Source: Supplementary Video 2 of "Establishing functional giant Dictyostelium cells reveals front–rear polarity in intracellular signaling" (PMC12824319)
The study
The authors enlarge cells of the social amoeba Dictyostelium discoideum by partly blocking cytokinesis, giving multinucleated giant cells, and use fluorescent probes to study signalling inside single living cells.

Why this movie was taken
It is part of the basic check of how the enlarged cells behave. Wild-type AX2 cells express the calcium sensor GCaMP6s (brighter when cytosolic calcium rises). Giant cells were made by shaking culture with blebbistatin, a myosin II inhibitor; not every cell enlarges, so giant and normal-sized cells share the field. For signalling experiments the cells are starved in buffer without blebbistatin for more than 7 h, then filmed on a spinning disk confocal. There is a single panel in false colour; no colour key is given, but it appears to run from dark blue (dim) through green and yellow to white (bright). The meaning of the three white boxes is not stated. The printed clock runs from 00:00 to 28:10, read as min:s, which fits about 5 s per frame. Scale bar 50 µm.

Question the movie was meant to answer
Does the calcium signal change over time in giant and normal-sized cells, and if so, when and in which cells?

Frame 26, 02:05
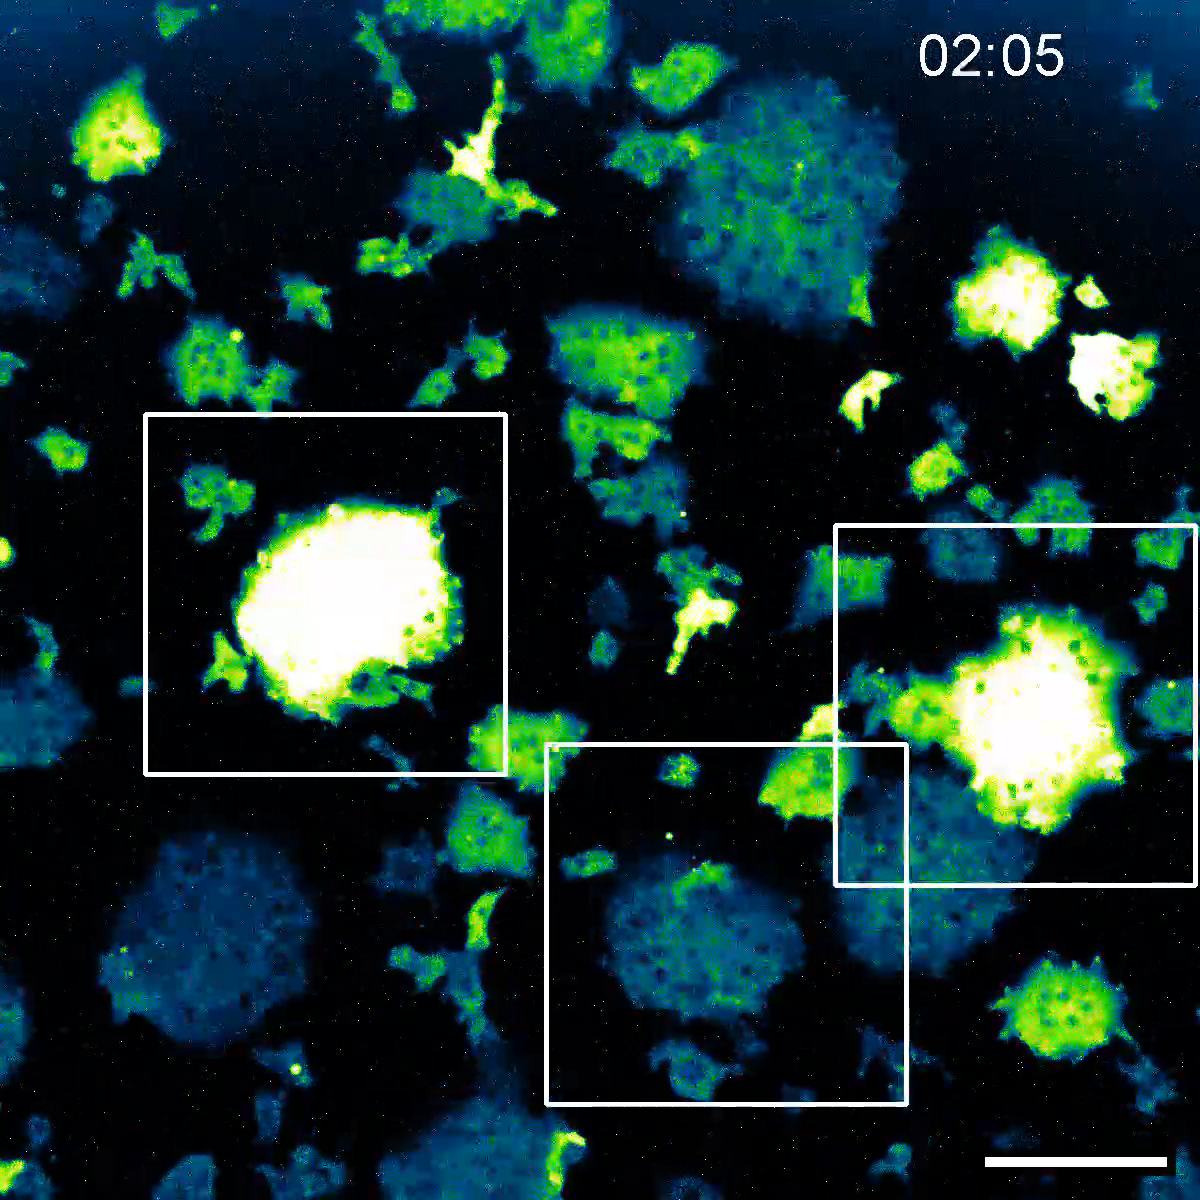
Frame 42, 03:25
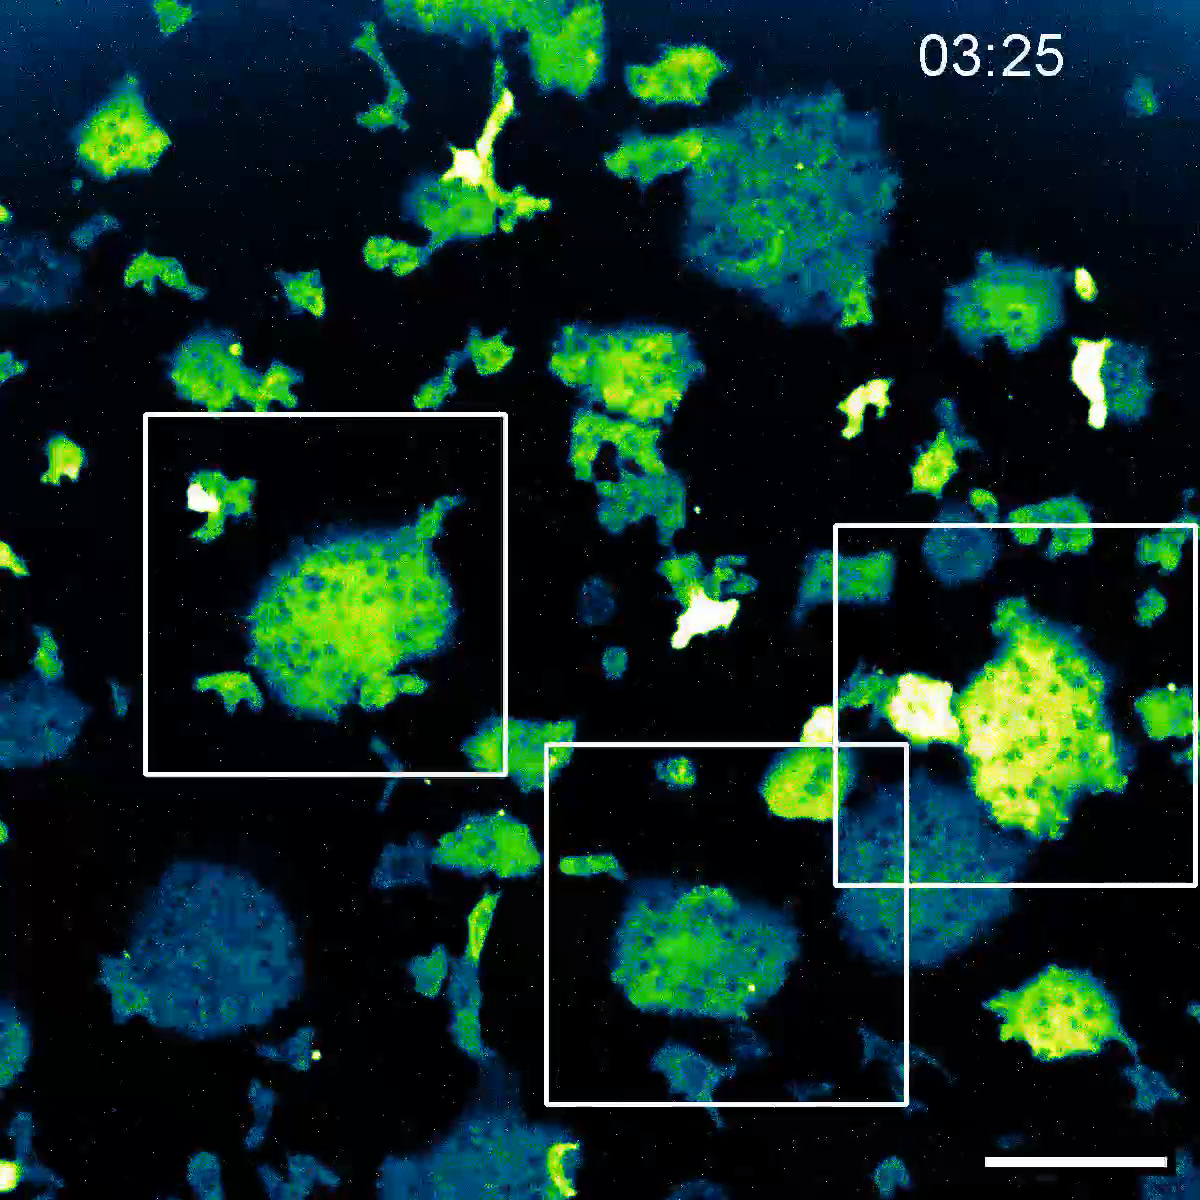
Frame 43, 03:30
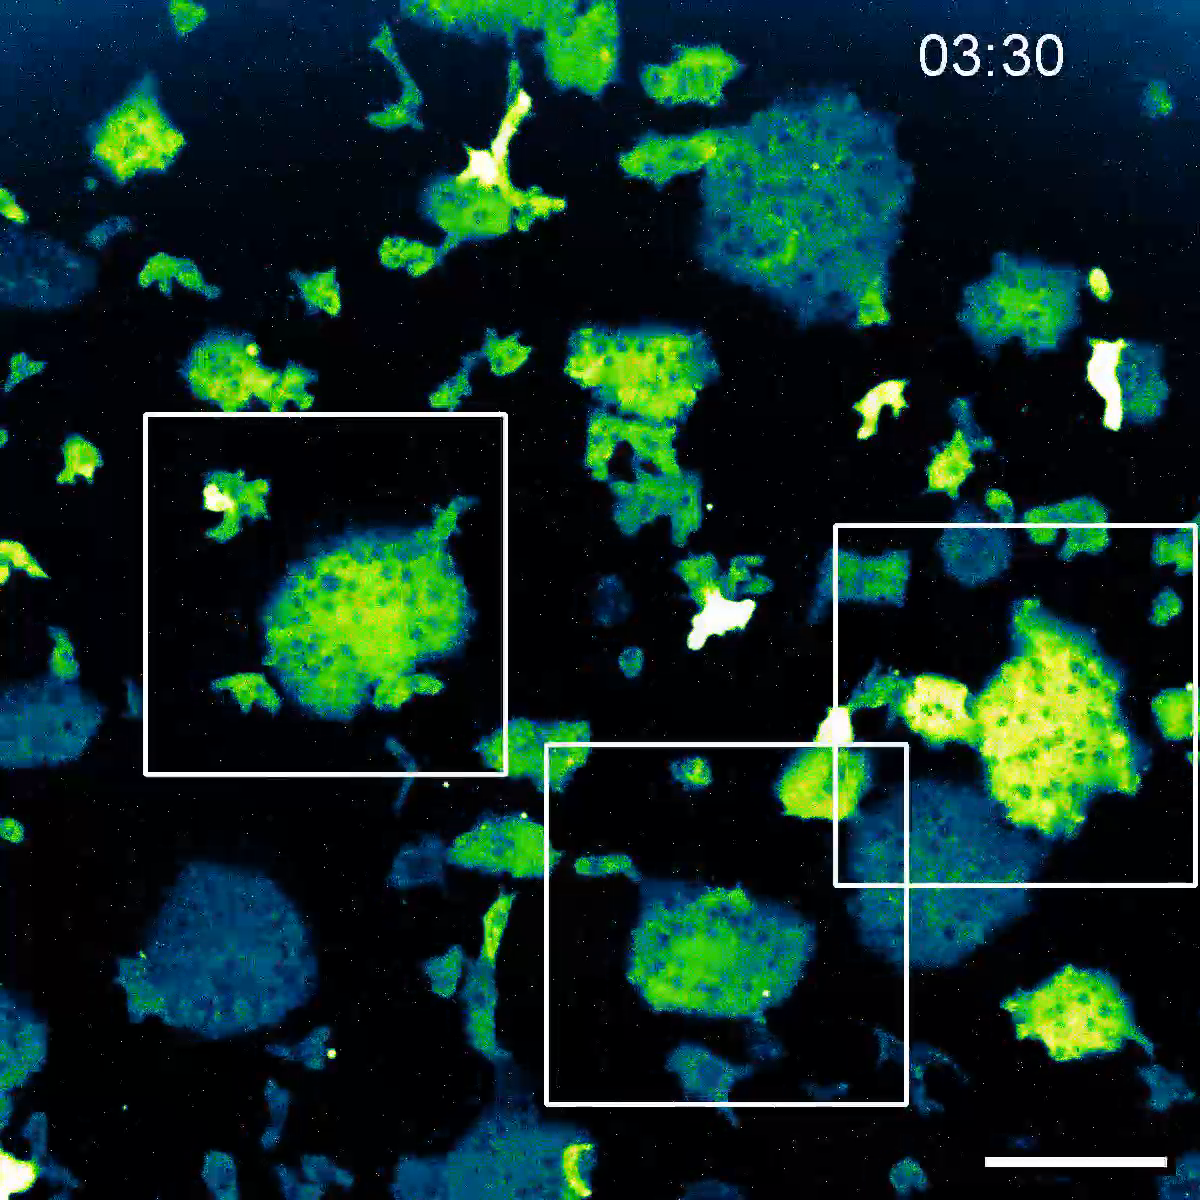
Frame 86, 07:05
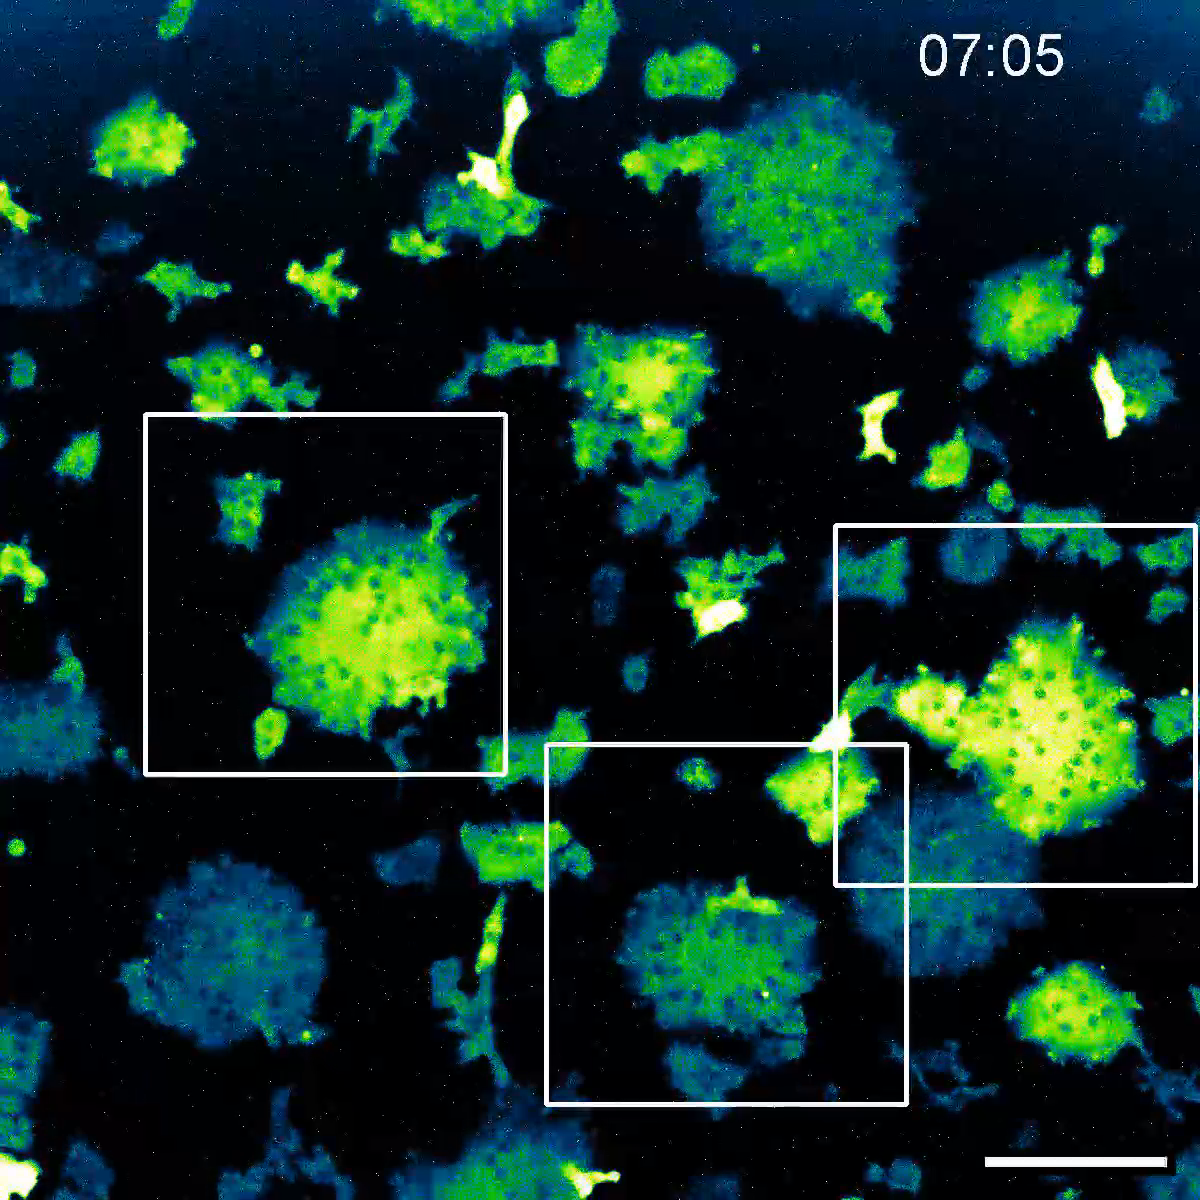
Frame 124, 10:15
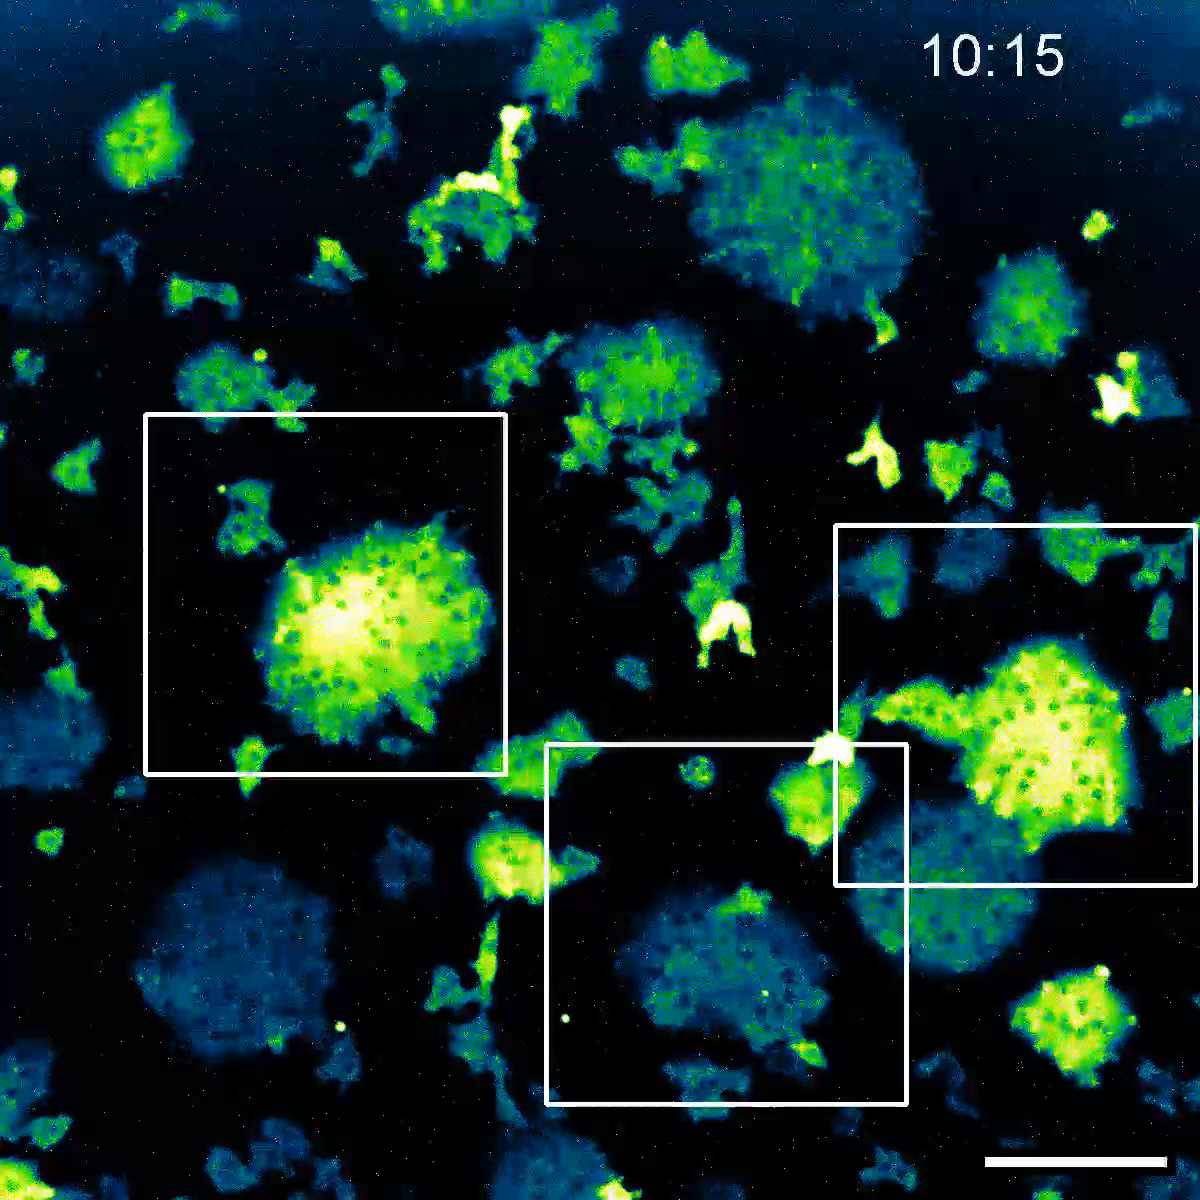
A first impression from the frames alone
Giants and normal-sized cells sharing the same field keep different calcium timing, with mid-sized cells in between. Seen: every followed giant joins four bursts (about 01:20, 09:30, 17:50 and 26:10), while most trackable small cells flash at unrelated times. Mid-sized cells look mixed: the upper-right one saturates at 02:05, just after the first burst, and the one above centre is bright at 26:30 between the left-box and top giants, but both also brighten at other times. Known: starved cells of ordinary size can respond to cAMP waves with calcium rises. Inference: coupling to the shared stimulus may increase with cell size. A giant averages over many receptors and channels, so a weak stimulus could give a reliable response, while a small cell with few channels is dominated by chance openings. Smaller contact area, saturation or developmental differences are alternatives.

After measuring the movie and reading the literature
Only giant cells flash calcium with each wave
In one field of starved amoebae, six giant cells raised calcium in 22 of 24 chances as four waves crossed the field, while ordinary and mid-sized cells beside them changed shape with the waves but flashed calcium no more often than by chance.

When starved Dictyostelium signal to each other, cAMP waves sweep the population every several minutes, and calcium is known to rise with them. This movie puts giants and ordinary cells under the same waves, so it can ask whether size changes the answer.

What cannot be tested here comes first: cAMP was not imaged in this field, there is no dose series, and no channel or receptor level. The cause of any size effect is open.

The giants are clear. Four bursts about 8.2 min apart cross the field from bottom to top at roughly 7 um/s. Six complete giants answered 22 of 24 times.

Smaller cells differ. At the arrival time predicted for their position, small cells responded in 6 of 119 cases and mid-sized cells in 5 of 59, no more than in off-burst windows (47/634 and 25/360). They are not silent: they fire 0.09-0.14 times per minute between waves, so the sensor works. Giants fired only twice in 106 cell-minutes, though averaging over a large cell hides local flashes. The first reader's main contrast holds. The claim that mid-sized cells lie in between does not: the upper-right cell joined one burst in four, and response does not rise with area among non-giants. Burst 1 alone, with 3 of 16 mid-sized responders, leans the other way.

Do smaller cells miss the wave? Probably not. Their contact area swells with its arrival (mid-sized +11%, small +6%) while calcium stays flat. In Video 1, another field with a cAMP probe, wave-locked dips appear in 67-82% of cells above 120 um2 but in 36% of the smallest. That sensing and calcium come apart in ordinary cells is inference across two movies.

A second calcium movie agrees, weakly. In Video 13 one giant doubled its signal while none of seven stably tracked neighbours rose; another flashed later. It is one giant and one event, and unstable tracks were left out.

Baseline brightness does not explain the contrast in any bin. Development, channel abundance and stretch remain open. Normal-sized populations do show synchronous GCaMP6s waves elsewhere (PMC9300675), so the failure here may depend on a weak wave or sparse plating.

The source paper plots three giant/normal pairs (Supplementary Fig. 2b), calls function comparable and attributes variability partly to baseline. Figs 6, 7 and Supplementary Fig. 14 show single giants only.

Uniform cAMP pulses at several doses on mixed-size cells with a ratiometric probe would decide it.

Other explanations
1. Probe level or baseline calcium (authors' partial explanation). Against: in all three baseline-brightness bins giants respond 88-100% and non-giants 4-9%; a dim mid-sized cell with giant-like baseline (about 320 um2, base 41-52) does not respond in any burst. Display brightness mixes probe level, thickness and calcium, so not fully excluded. 10%.
2. Development: cells that did not enlarge may be less advanced in calcium signalling. Wave-timed shape change says they sense the wave, but channel or receptor level is unknown. 15%.
3. Mechanical: giants reshape most (22%) and might open stretch-gated channels. Mid-sized cells reshape 11% without calcium. Untested. 10%.
4. Weak wave near threshold in a sparse field, giants more sensitive: a version of the best explanation, untested.
5. Tracking or noise hides small-cell responses. Against: the same tracks catch their spontaneous flashes (25% of non-giant tracks exceed 0.5) and aligned medians are flat. In Video 13 several neighbours were lost or unstable. 5%.
6. Scattered light or threshold effects cause the area change in non-giants. Flat brightness argues against; not separately tested.

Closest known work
Nearest, opened: PMC9300675 (passages). GCaMP6s in normal-sized Dictyostelium shows synchronous calcium oscillations and waves that depend on cAMP relay in early aggregation and mounds. Same probe, same kind of wave. It speaks against a general failure of normal cells to respond; what is left as new is that beside giants in this mixed, sparse field they do not respond above chance while the giants do.
PMC12824319 (source; passages and figures opened): same movie, three pairs plotted, concludes comparable function.
PMC13696953 (passages): GCaMP3 transients after added cAMP in developed normal-sized cells; no size comparison in the passages read.
PMC2917103 (not opened, search opening only): random calcium spikes from single-channel noise; a lead for theory, not about cell size.
Searches on giant or fused Dictyostelium and calcium found no size-dependent coupling; the search covers titles and abstracts of open papers only.

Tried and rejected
Automatic watershed cut giants into pieces; hand seeds used instead. 'Mid-sized in between': rejected, burst response equals off-burst response. Area trend among non-giants: none. Probe level: contrast persists in each baseline bin. Centroid speed rises slightly at the wave in all classes; no null run, not relied on. First Video 1 run stopped early, redone at half resolution. In Video 13 one neighbour (top2) was bright in the giant's window, but it was already bright at frame 1 and its area was unstable, so it was not counted; other unstable tracks were also left out, and the giant mask covered only part of the cell. Edge-cut cells were called giants partly from behaviour, so 22/24 is the count to trust. Giant burst size falls over the movie (median 1.32, 0.93, 0.64, 0.47), unexplained.

